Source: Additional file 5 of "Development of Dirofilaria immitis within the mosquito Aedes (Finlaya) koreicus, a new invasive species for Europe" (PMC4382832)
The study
The authors test in the laboratory whether the mosquito Aedes koreicus, from a colony started with larvae collected in north-eastern Italy, can act as a vector of the dog heartworm Dirofilaria immitis, a filarial nematode. Mosquitoes were fed through an artificial feeder on blood from a naturally infected dog (about 3000 microfilariae per ml) or on uninfected blood, and kept at about 25 °C. Killed or naturally dead mosquitoes were dissected in buffered saline, with head, thorax and abdomen on separate slides, and searched for parasite stages under a microscope.

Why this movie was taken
It documents the proboscis of a mosquito from the infected-blood group. No stain or fluorescent marker is mentioned; colours appear to be those of transmitted light. It is a single panel. The view and background tint differ between the first and last frames, so it may join several clips (not stated). The day after feeding, magnification, frame interval and scale are not given; a faint unnumbered graticule is visible in the last frame.

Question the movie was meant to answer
Are parasite larvae present in or near the proboscis, and if so, where are they and what do they do?

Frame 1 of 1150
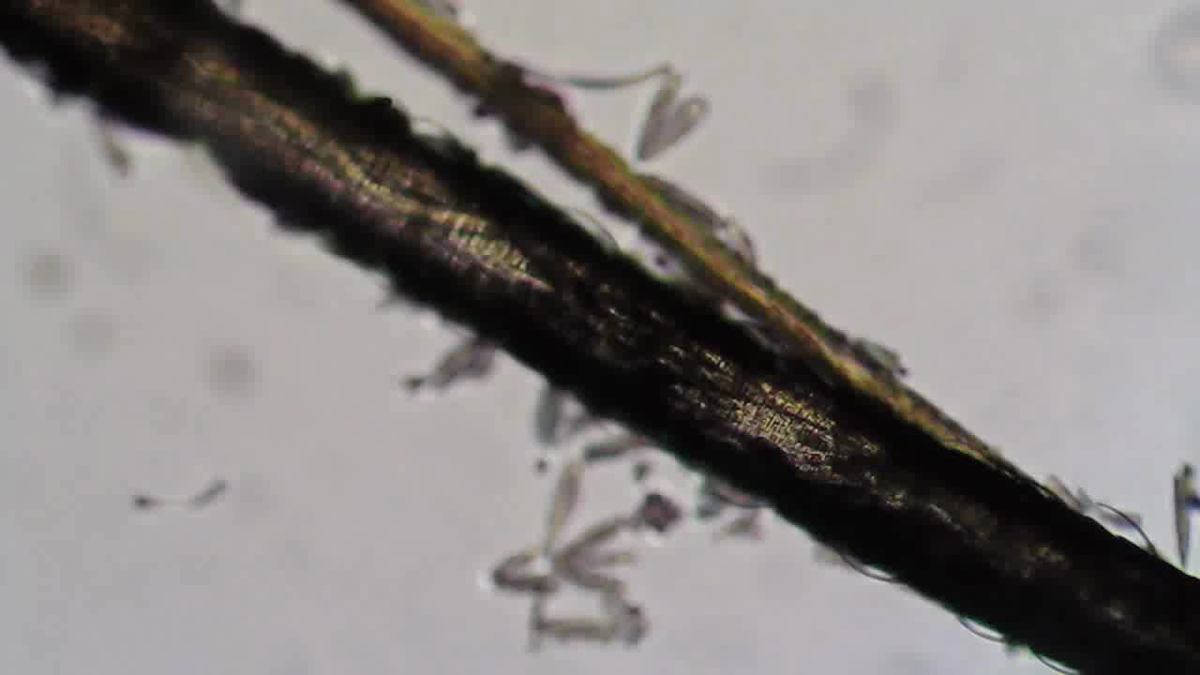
The mosquito's proboscis is the exit route that *Dirofilaria immitis* must reach to be transmitted. Its dark, scale-covered sheath, the labium, is a hollow cuticular tube containing haemolymph, muscle, nerves and tracheae. The slender, smoother amber rod alongside is probably the stylet bundle, lifted out of the labial groove during dissection. In a normal bite, the labium bends back while the stylets pierce skin, draw blood and deliver saliva.

In known vectors, ingested microfilariae leave the midgut, develop to infective third-stage larvae (L3) in the Malpighian tubules, and then travel through the haemocoel to the head and labium. During feeding, L3 break out, mostly near the labium's tip, onto the skin in a drop of haemolymph and enter through the bite wound. They do not travel down the salivary channel. Live larvae here would therefore suggest that *Ae. koreicus* lets the parasite complete its development and migration.

At this moment no larva can be identified. Pigmented cuticle and overlapping scales block most of the light, so a worm inside could be hidden. The finely striped bright patches are probably ridged scales or cuticle, though underlying muscle is possible. The paddle-shaped pieces outside are shed scales, not parasites. Sustained bending or gliding within the sheath would be the telling evidence.

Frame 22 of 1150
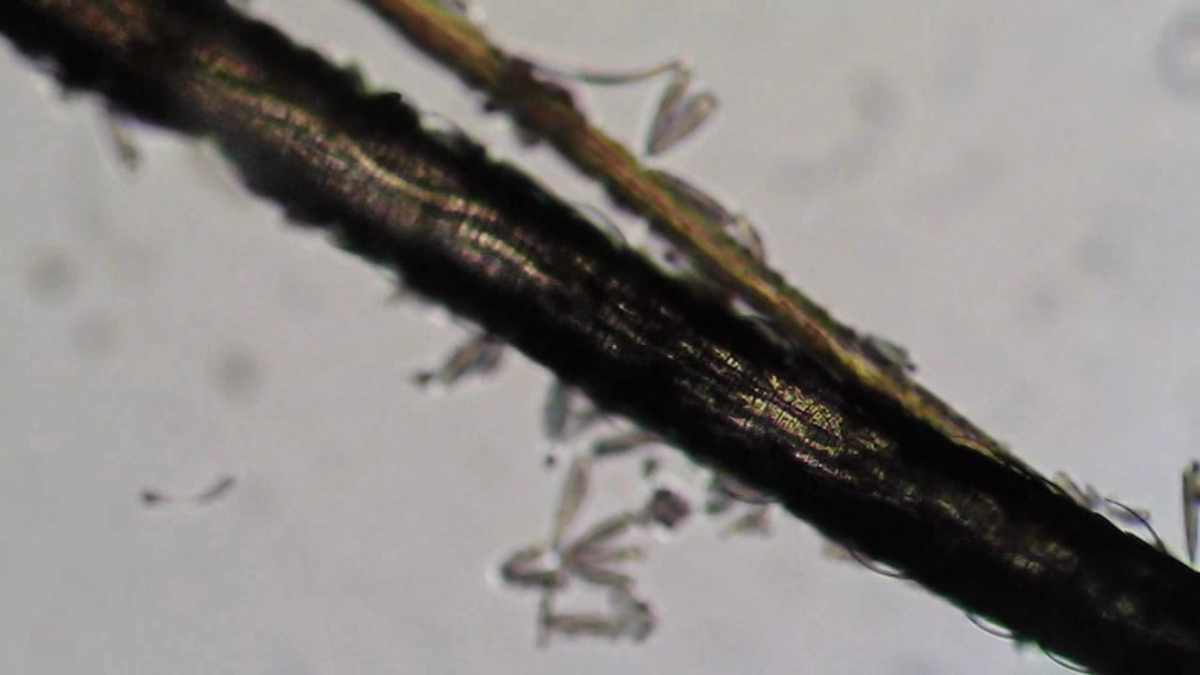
Something slender is now moving inside the labium, most likely a living filarial larva flexing in the haemolymph-filled space. In the half of the sheath beside the free amber rod, a wavy bright line reshapes gradually. The lit patch below it narrows from a broad striped area into long, curved lines that nearly continue the wave, and the patch further along the sheath also changes. The sheath's outline and the shed scales only drift slightly together, so the change is internal and not a bend of the proboscis.

Nematodes bend by contracting longitudinal muscles on one side against a pressurised body, and a narrow tube would confine those bends to shallow waves. My first reading of the patches as cuticle now needs revising: the fine cross-stripes may still be cuticle or scales, but the shifting lines probably mark a body beneath. Focus change or passively displaced labial tissue remains possible. Neither end of a worm is visible, so its stage, number and direction of travel cannot be determined.

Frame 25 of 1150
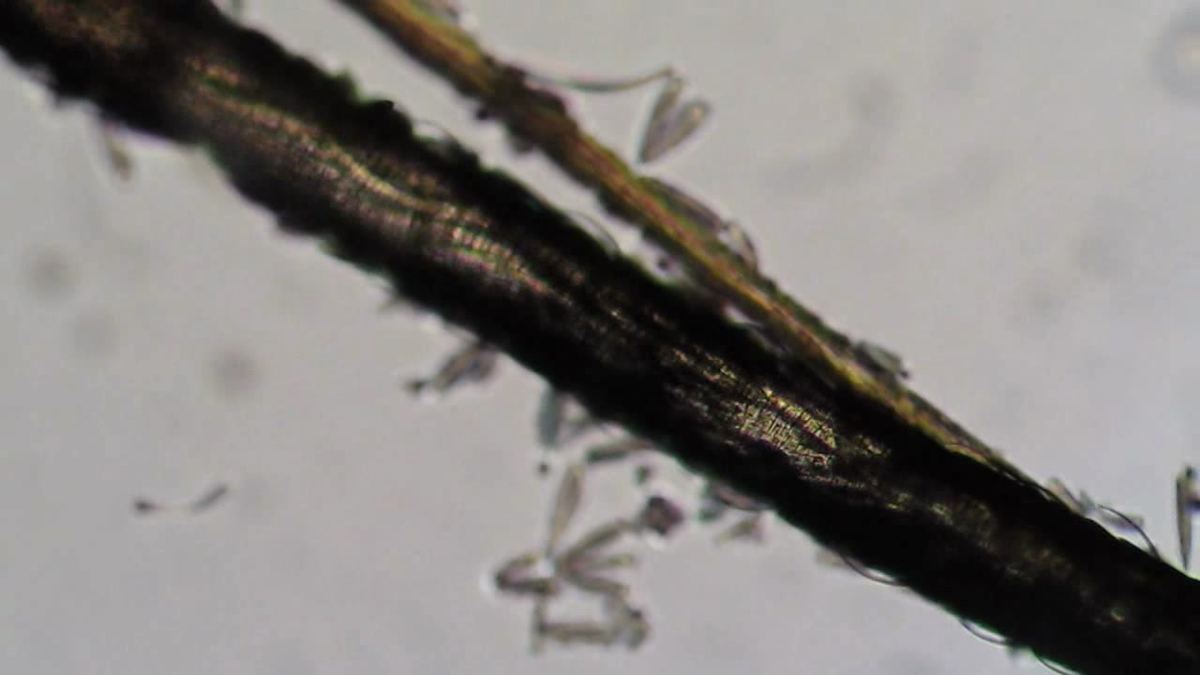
The presumed larva probably keeps flexing in place inside the labium. Over these few frames the wavy bright line softens, and the narrow, curved band just below it spreads into a broader set of parallel, cross-striped rows. Further along the sheath, the faint lines between the two bright patches are partly lost while the second patch is rearranged. The labium and the free rod shift together only slightly, so the proboscis itself is not bending.

The fine cross-stripes persist while the brightness behind them moves. That fits fixed ridges of scale or cuticle, with a transparent, cylindrical worm underneath bending the light as its curve changes. Alternating contraction of its dorsal and ventral muscles would produce such a change without forward travel. The change is small, and a slight refocus or moving labial tissue could contribute. No head or tail is visible, and nothing leaves the sheath, so neither migration nor escape is shown.

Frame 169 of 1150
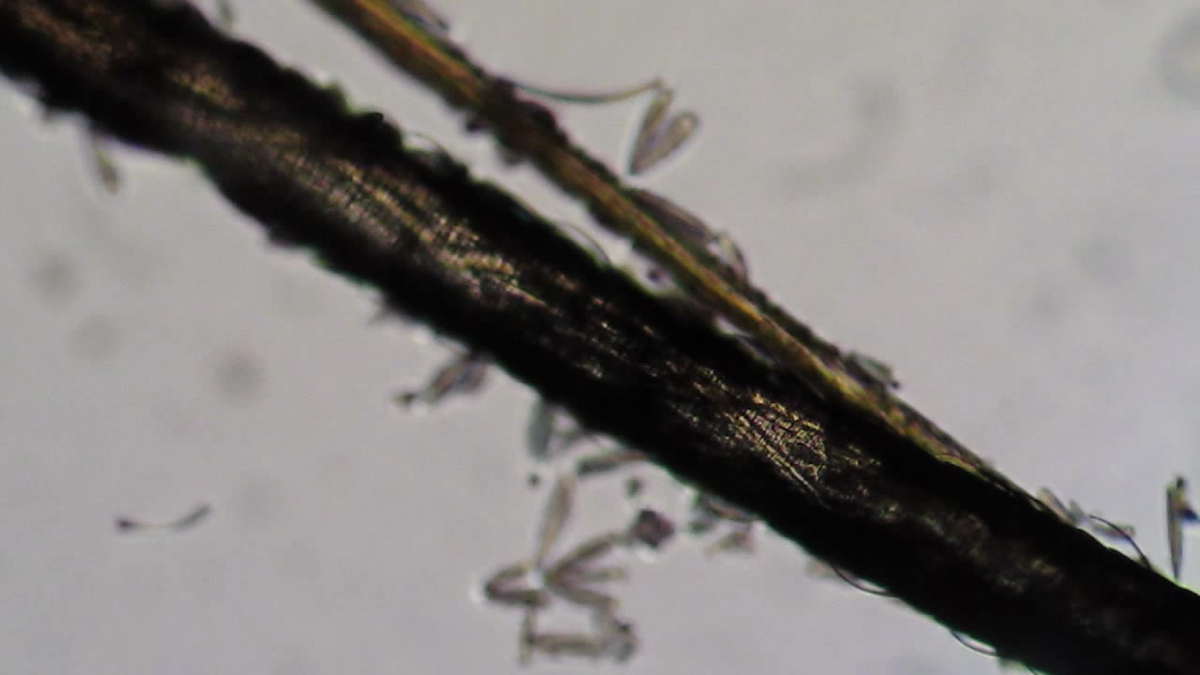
The suspected larva keeps working inside the labium throughout this interval, bending repeatedly. The single wavy line beside the free rod first straightens into parallel rows, splits into diverging curved lines, draws out into a long, nearly straight streak, then broadens and ends as a short, kinked patch. In the patch further along, oblique lines appear, give way to smoother lengthwise rows, and return by the end, fanning out and seeming to cross.

These forms come and go in no steady direction, while the sheath's edge and the shed scales stay similarly sharp and only drift together. That weakens the refocusing and passive-displacement explanations I kept open, and favours active muscle work by a living worm. Residual twitching of the labium's own muscles is less likely but not excluded.

Activity in both regions could come from one long body or from several larvae lying side by side; the crossing lines hint at the latter, but fixed cuticular ridges could also produce them. No worm end is visible and nothing emerges, so stage and number remain unknown, and a long body sliding lengthwise under these windows could not be told from one bending in place.

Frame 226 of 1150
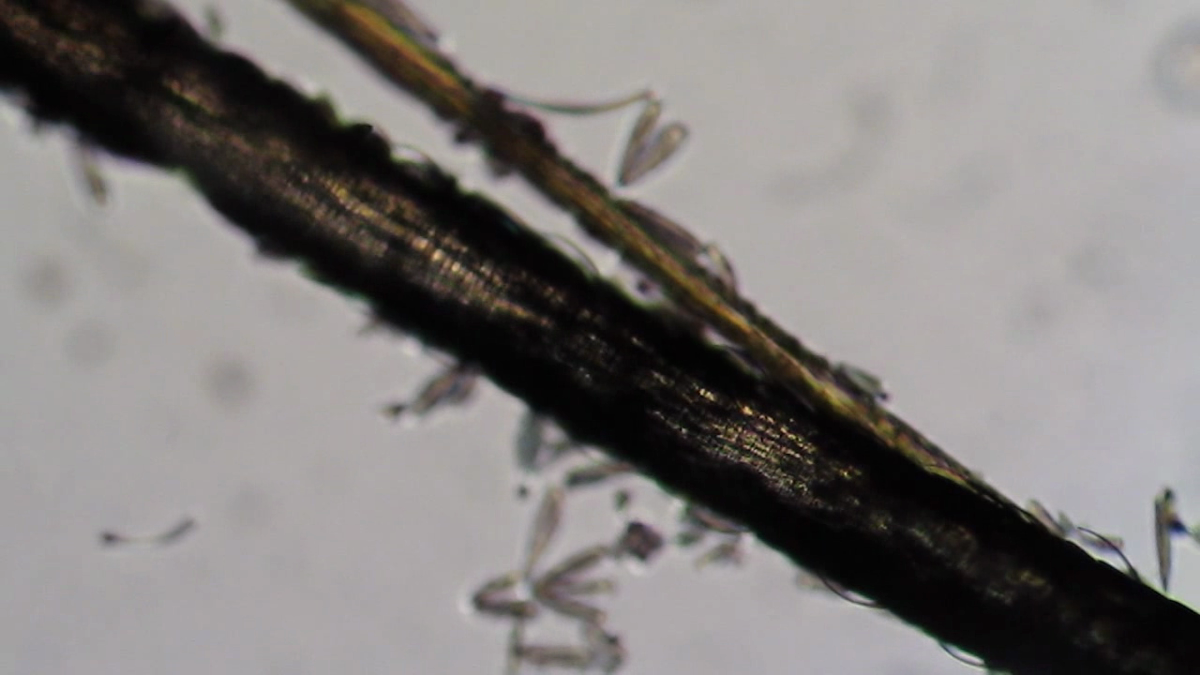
The suspected larva relaxes from a tighter bend into a straighter posture along the labium, with activity continuing but gentler. The kink in the region beside the upper part of the free rod is lost early, leaving a smooth, shallow line that runs along the sheath and changes only modestly afterwards. The patch further along keeps its oblique, crossing lines for longer, then combs out into nearly parallel lengthwise rows. The sheath and scales merely drift together.

Because the crossing lines disappear, fixed cuticular ridges cannot explain them, as I had allowed; the fine cross-stripes that persist probably are such ridges. Straightening at one site before the other could be a bend passing along one long worm as its longitudinal muscles relax in turn, or two larvae moving independently. These frames cannot separate the two. Both regions stay occupied, no worm end appears and nothing leaves the sheath, so this is posture change without demonstrated travel.

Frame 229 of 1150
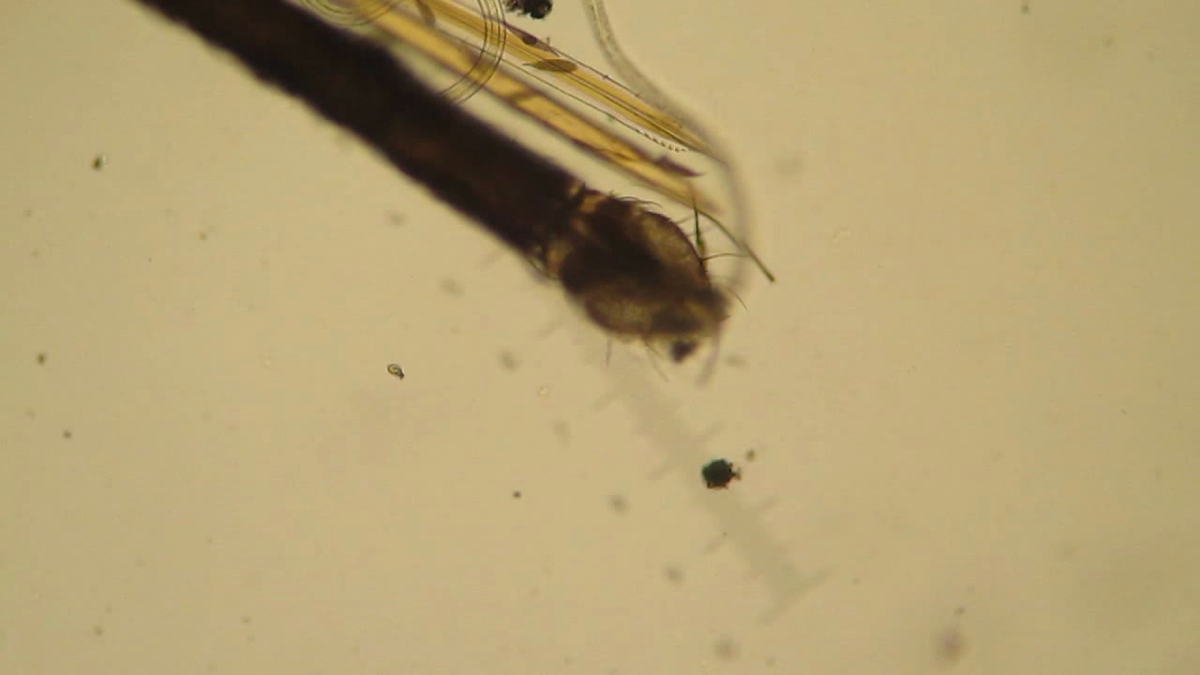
The recording cuts here to the proboscis tip, so the switch between scenes is not something the parasite did, and I cannot tell whether this is the same mosquito. The dark labium ends at a joint with the labella, the paired, hairy sensory lobes that steady the stylets during a bite. Beside it the amber stylets lie splayed; a row of minute points near one end is probably the toothed tip of a maxilla, which supports reading the earlier rod as part of the stylet bundle.

A pale, translucent, smoothly curved strand now arches past the stylets and alongside the labella. It could be a filarial larva outside the sheath, at the exit site known from other vectors, or a flexible stylet bent free in dissection. The fine curved lines crossing the stylets further back could be another loop or a fluid edge. Neither moves over these few frames, so emergence is not shown. The faint barred streak beyond the tip is the graticule, not a worm.

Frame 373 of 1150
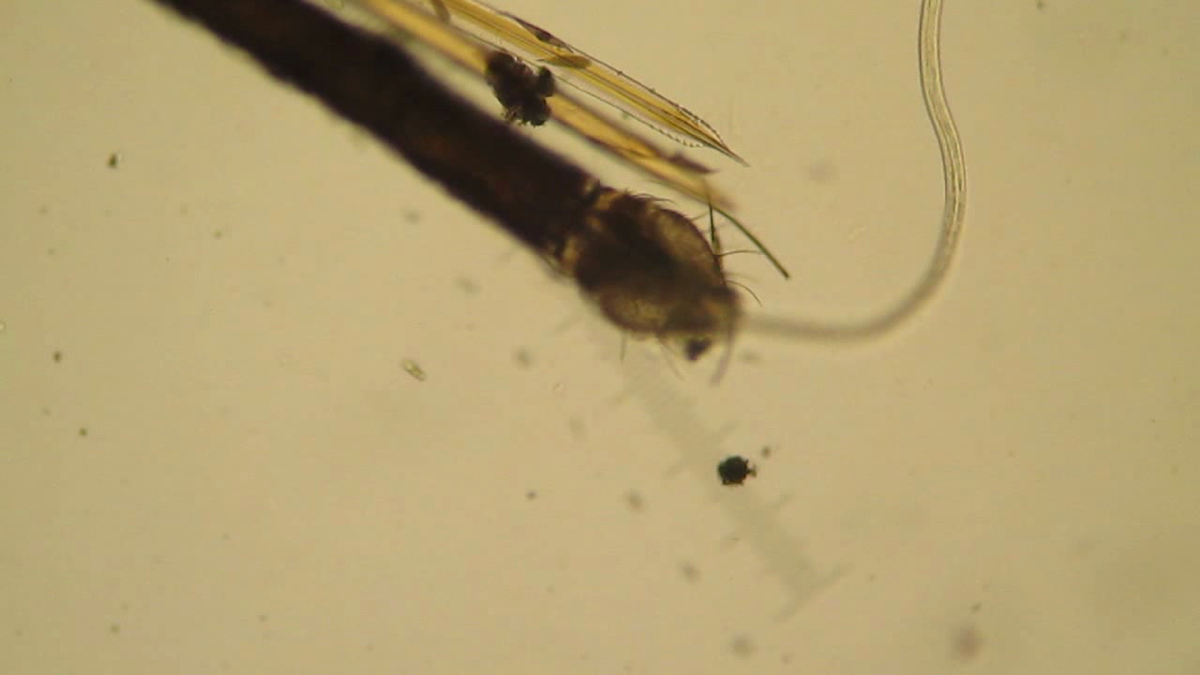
The pale strand is a living filarial larva outside the sheath, bending under its own muscle power; this rules out the displaced stylet I had kept open. At first its arch beside the labella shifts modestly, and its rear part comes to lie along the stylets. It then swings quickly out into the fluid and ends in a wide S-shaped bend, while labium and stylets stay nearly still. The curved lines over the stylets slide back across the labium and out of view, probably another loop of the same worm or a second one.

With opposing longitudinal muscles acting on a pressurised body, such whole-body sweeps are possible once no tube confines them. The long, slender form fits an L3 rather than the short "sausage" stage, but its stage is unconfirmed.

The worm stays close to the labellar tip, where it blurs out of focus. It may still be partly held inside, or merely cross the lobes, so its exit point is not shown. The larva may also have dragged in the dark clump.

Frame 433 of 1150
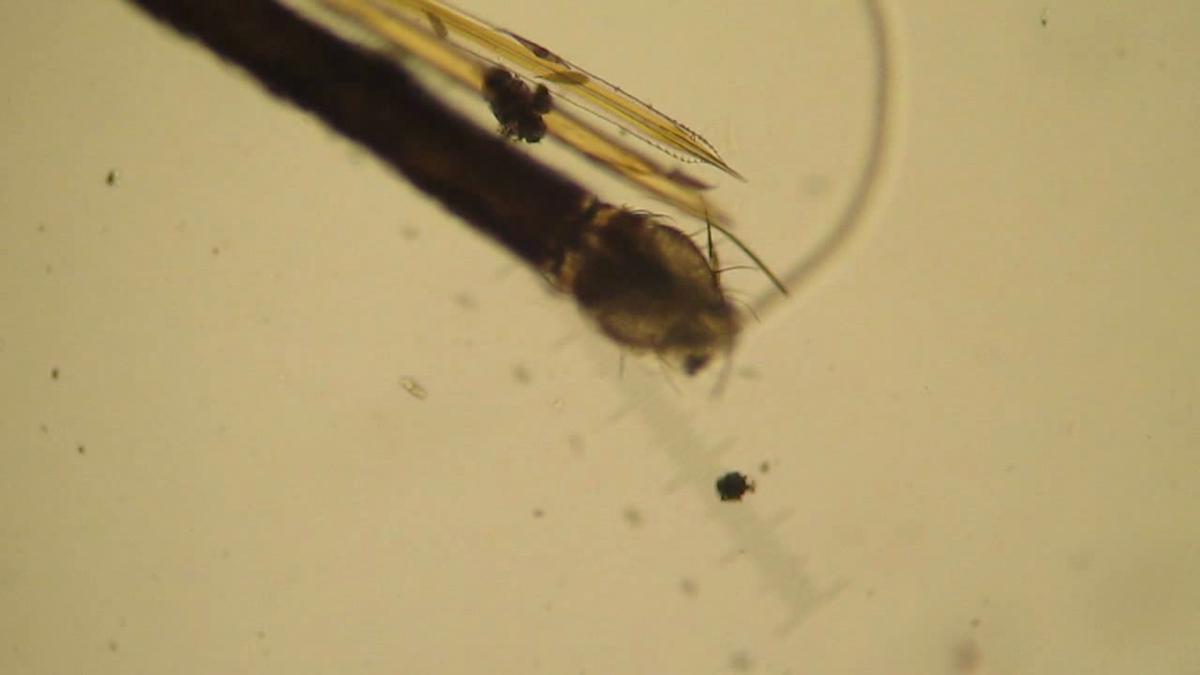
The larva sweeps its exposed body through the fluid while one end stays fixed at the labellar tip, like a hose pivoting at its nozzle. The S-bend first opens outward and briefly brings a narrow free end into view. The body then swings back toward the stylet side and finishes as a single smooth arc, tilted out of the focal plane. Lengthwise muscles along one side probably contract together, merging two opposed bends into one.

The pivot barely moves although the angle at which the body leaves it changes markedly, and no worm shows on the far side of the labella. That favours a larva still gripped within or between the lobes over one merely crossing them, though sticking to the surface is possible. The exposed part, about three times the labella's length when its end is visible, further supports L3. Head and tail cannot be told apart, and because the free end soon leaves view, further emergence cannot be measured.

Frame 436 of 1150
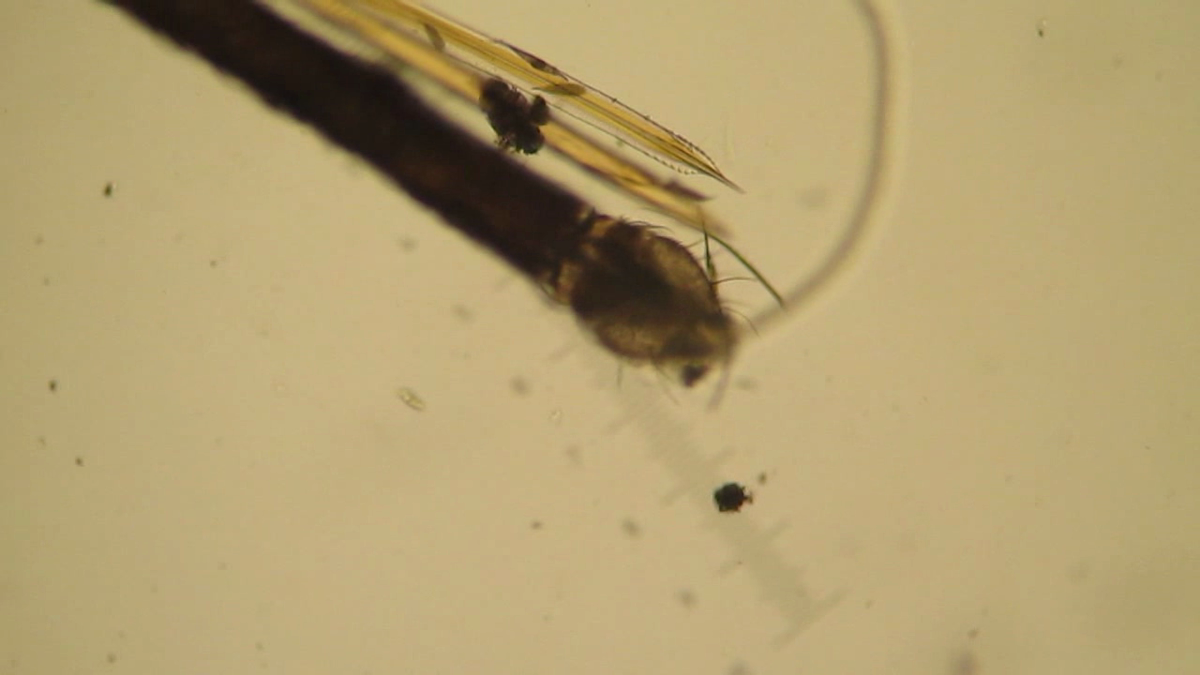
The larva holds its single smooth arc, with at most a slight change of curve near its base, within about half a body width. The labium, labella, stylets, loose debris, worm and even the eyepiece scale all shift together by the same small amount, so the view has moved; neither the mosquito's mouthparts nor the parasite is pulling on anything. The worm keeping its place at the labellar tip therefore adds no new evidence that the lobes grip it.

The interval is only three frames, too short to tell a pause between sweeps from slow bending. The worm is probably keeping its curve through steady tension in the muscles on the inner side, balanced by its internal pressure and elastic cuticle. The free end remains out of view and the labellar end is still blurred, so neither further emergence nor withdrawal can be shown.

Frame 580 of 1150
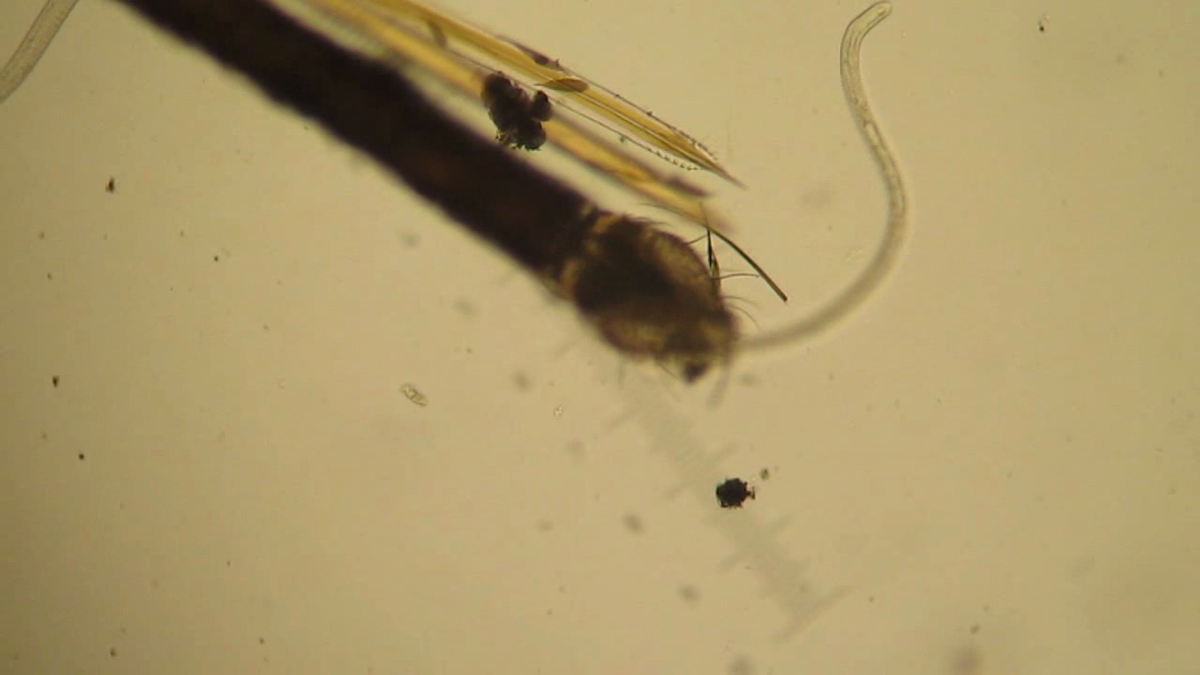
The larva at the labellar tip goes on bending around its fixed point, and a second larva is present on the other side of the labium. The first worm tightens its arc and adds an opposite bend further out, its exit angle swinging back and forth. Its free end curls briefly into view beyond the stylets early in the interval, leaves again, and returns late as the body opens outward into an S-bend. Opposing lengthwise muscles are probably contracting at different levels of the body.

The labellar attachment hardly moves through all this, which strengthens the case for a larva still gripped by or within the lobes, though adhesion remains possible. About three labellar lengths are exposed when the free end first shows, much as before, so these sweeps bring no clear further emergence.

On the labium's other side, a similar pale strand appears, pushes a tapered free end into view, then loops and shifts independently. Because the first worm's course from the labella to its own free end can be followed elsewhere, this is most likely another larva, free at one end at least. How it left the mosquito, naturally or through dissection, is not shown.

